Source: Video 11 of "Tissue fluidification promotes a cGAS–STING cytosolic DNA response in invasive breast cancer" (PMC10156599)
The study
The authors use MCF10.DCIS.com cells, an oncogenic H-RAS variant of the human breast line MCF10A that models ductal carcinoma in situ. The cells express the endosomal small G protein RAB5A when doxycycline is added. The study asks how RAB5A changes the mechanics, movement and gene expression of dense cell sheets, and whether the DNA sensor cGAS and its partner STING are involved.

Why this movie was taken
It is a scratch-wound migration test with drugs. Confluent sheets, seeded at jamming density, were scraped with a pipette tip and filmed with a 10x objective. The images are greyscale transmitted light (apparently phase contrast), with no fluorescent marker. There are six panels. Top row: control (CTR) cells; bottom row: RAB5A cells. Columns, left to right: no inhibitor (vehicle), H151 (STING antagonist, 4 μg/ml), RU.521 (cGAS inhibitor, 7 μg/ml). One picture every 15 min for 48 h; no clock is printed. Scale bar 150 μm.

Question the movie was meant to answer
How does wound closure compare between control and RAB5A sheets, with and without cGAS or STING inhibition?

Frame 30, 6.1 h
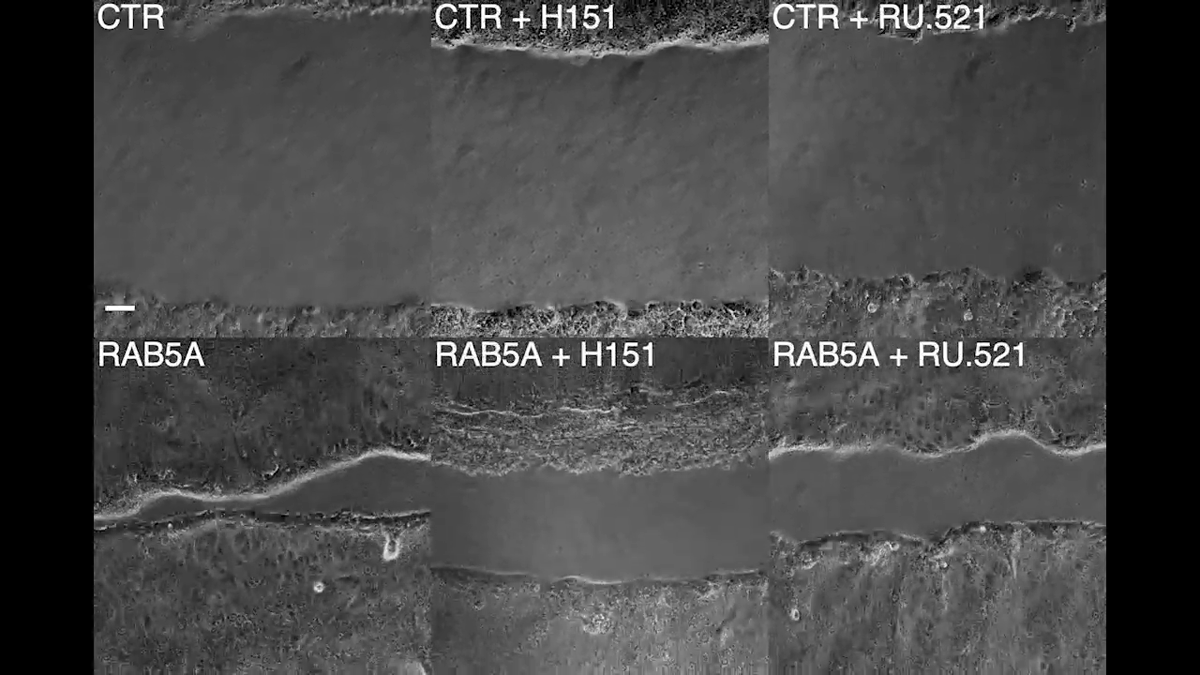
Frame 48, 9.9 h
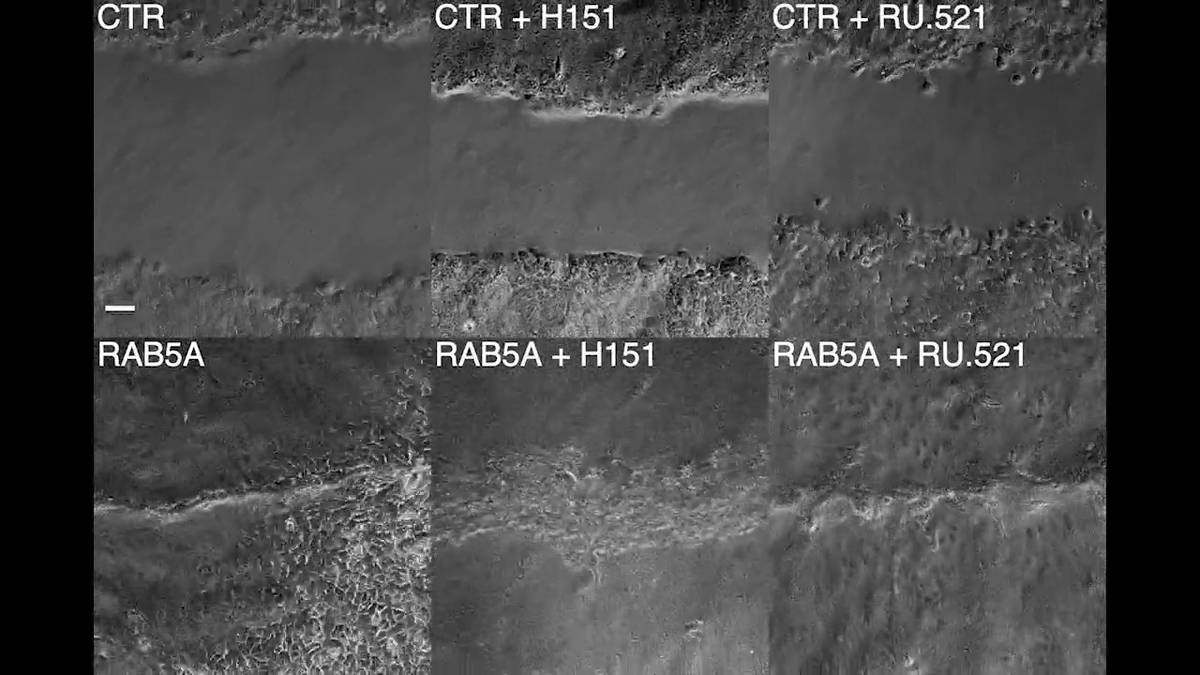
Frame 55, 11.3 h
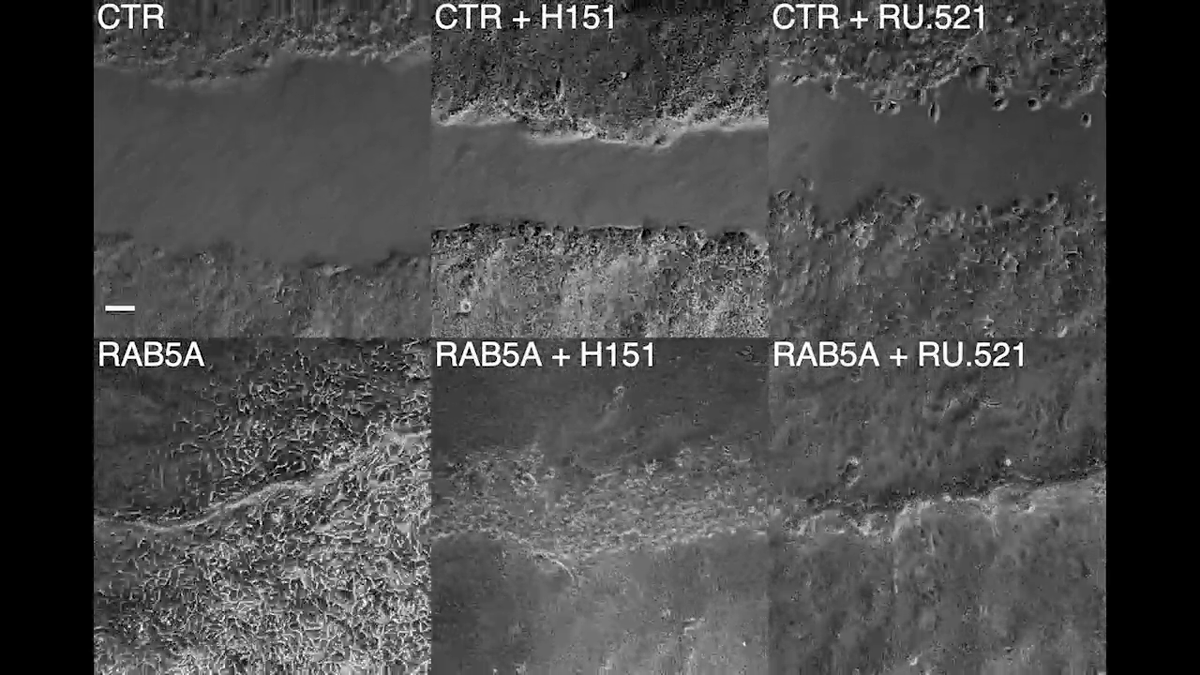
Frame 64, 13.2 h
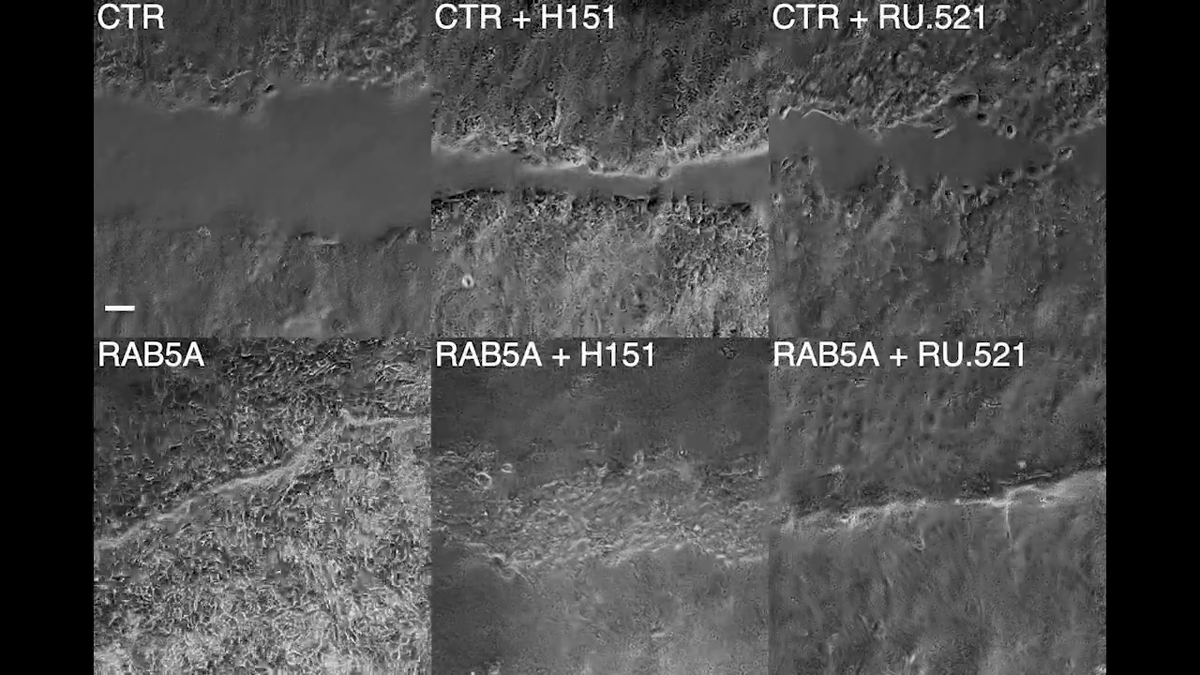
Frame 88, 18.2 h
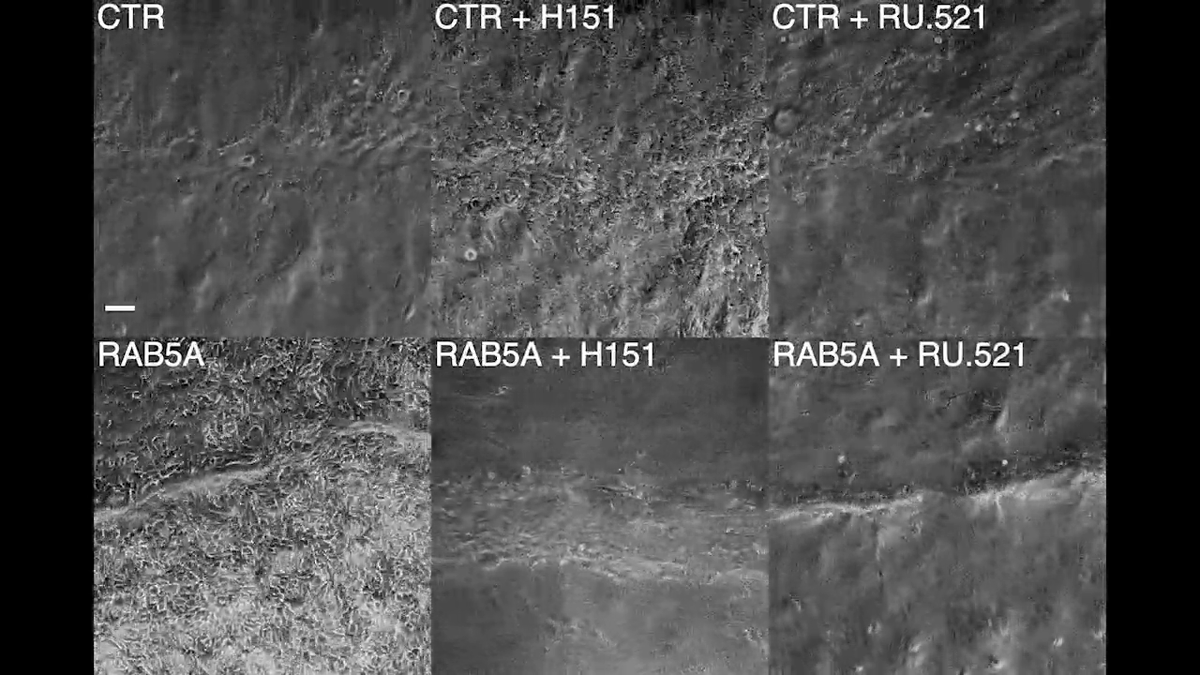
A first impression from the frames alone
The outlined state starts where the RAB5A wound seals last and sweeps outward soon after sealing. Seen: the RAB5A gap zips shut from one end (touching by 6.1-6.7 h), and the other end seals by 8.2 h. At 9.4 h outlined cells first appear at that last-closing end, then cross both sheets until about 13 h. CTR + H151 also first shows outlined cells near its newly closed seam, stronger toward one end, at 14.9 h. Inference: final sealing may release front tension or trigger a contact signal (contraction, height change, ERK or calcium relay) that spreads faster than cells crawl. Both RAB5A drug panels seal without a sweep, so sealing alone is not sufficient. Focus drift or uneven illumination remains a serious alternative, since the strongest contrast lies on the same side of the field.

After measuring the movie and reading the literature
A cell-outline wave crosses a healed cell sheet
In one of six filmed wounds, about an hour after a RAB5A-expressing breast cell sheet closed its scratch, a front of sharply outlined cells crossed the field at roughly half a millimetre per hour, but eight of nine closed wounds showed no such front, so closure alone does not explain it.

In one of six wounds filmed here, the RAB5A sheet changes appearance in a travelling front after its scratch closes. Before it, cells are almost invisible although debris and seam are sharp; behind it they are boldly outlined. The gap closes left to right, with contact at the right by about 7.3 h, and outlined cells first appear at the right border just below the seam at about 8.5 h. Each spot switches in about 0.8 h, and the front crosses at about 435-620 um/h. That much is seen.

Whether sealing causes it cannot be tested directly in a single event, and the count speaks against it: eight of nine closed wounds examined in two movies show no sharp sweep. RAB5A+RU.521 seals and stays flat. RAB5A+H151 becomes outlined some 35 h after sealing, away from its seam. CTR+H151 had textured flanks before sealing and then filled in slowly. Unwounded HaCaT RAB5A cells with EGF also gain outlines, gradually.

The origin is unresolved. The earliest fitted onsets do lie by the seam at the right border, which favours the first reader. But a second patch starts at the bottom, and the whole map fits a plane or an outside source better than the seam end (R2 0.715 against at most 0.57). The seam continues out of view.

Is it only focus? No z-stack exists; a planar front with rising brightness (75 to 132 in the lower sheet) is what drift on a tilted dish could give. Against this, upper-sheet flow goes from about zero to 73-89 um/h after the front passes and stops by 4 h, the mid-seam shifts, and debris stays sharp. The lower sheet was already moving and changes little. I put a real tissue event at about 70%.

Mechanism is untested. Block matching suggests that tissue ahead is drawn towards the front, as contraction would do, but optical flow does not show it, and matching fails at the front. Contraction and a push from outside remain about equally likely.

The paper plots closure speed only (Extended Data Fig. 9h), and no passage read mentions a front. The nearest paper opened, PMC12866692, describes wound-free flocking with density fluctuations; the sharp front is what is left as new, from one field. Larger fields, z-stacks and ERK or myosin reporters in many wounds would decide it.

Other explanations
1. Final sealing triggers the wave (20%). For: onset 1-1.5 h after contact, earliest at the right border by the seam. Against: 8 of 9 closed wounds have no sharp sweep; RAB5A+RU.521 seals and stays flat; RAB5A+H151 outlines only at about 43-44 h, some 35 h after sealing, at bottom and upper left while its seam band stays at 9-14 (the 44 h step coincides with a keyframe but persists, and upper left keeps rising to 48 h); second patch at the bottom.

2. Focus drift over a tilted dish, or illumination (25-30%). For: near-planar front at constant speed, strongest lower right, brightness rise. Against: debris sharp before arrival, seam displacement, upper-sheet flow after passage. Decisive test, a z-stack, does not exist.

3. Compression pushed in from the right (about 30% given a real event). For: flow behind the front runs along it; optical flow shows no pull ahead. Against: block matching suggests pull.

4. Travelling contraction (about 35% given a real event). The pull ahead is its main support and is method-dependent.

5. Tear or peel outside the field with recoil (10%). Cannot be seen.

6. Toxicity or death (5-10%). The texture keeps changing (frame correlation 0.03-0.10 at lag 5, 22-42 h), which argues against a static dead sheet.

7. Compression artefact: not the cause (sweep lies between keyframes), but it degrades the flow data.

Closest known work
Nearest opened: PMC12866692 (passages). EGF-triggered flocking in quiescent HaCaT without a wound, streaming from about 16 h with lasting density fluctuations. Same: late collective flow with density change in an EGFR-driven sheet. Left as new: a sharp outline front crossing one healed field in about 3 h.
PMC6131553 (passages): sheet-wide burst of keratinocyte migration without a wound, mean maximum 37 um/h at 8-16 h. Same: transient burst. Differs: no contrast front in passages read.
PMC8548211 (abstract only): EGFR ligands and cell-to-cell ERK waves. Possible driver; differs in being a reporter signal.
PMC5990758, PMC4109844 (abstracts only): velocity or directionality waves from an open edge. Differs: the gap is already closed.
A remembered paper on deformation waves at repulsive epithelial boundaries was searched for and not found, so it remains an untested lead.

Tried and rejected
Low-threshold onset map: noisy at seam and label, replaced by sigmoid fits away from the seam. Onset maps for CTR+H151 mark cells filling the gap, so regional time courses were used. Radial and planar fits cannot be told apart (both R2 0.715), so no off-field source is claimed as located. Single-point seam tracing jumps at the ends, so only mid-seam is quoted. The pull ahead of the front was seen by block matching but not optical flow, so it is no longer used as main evidence. Motion alone does not give outlines (RAB5A+H151). Flow in the HaCaT movie and at the late RAB5A+H151 change was not measured.

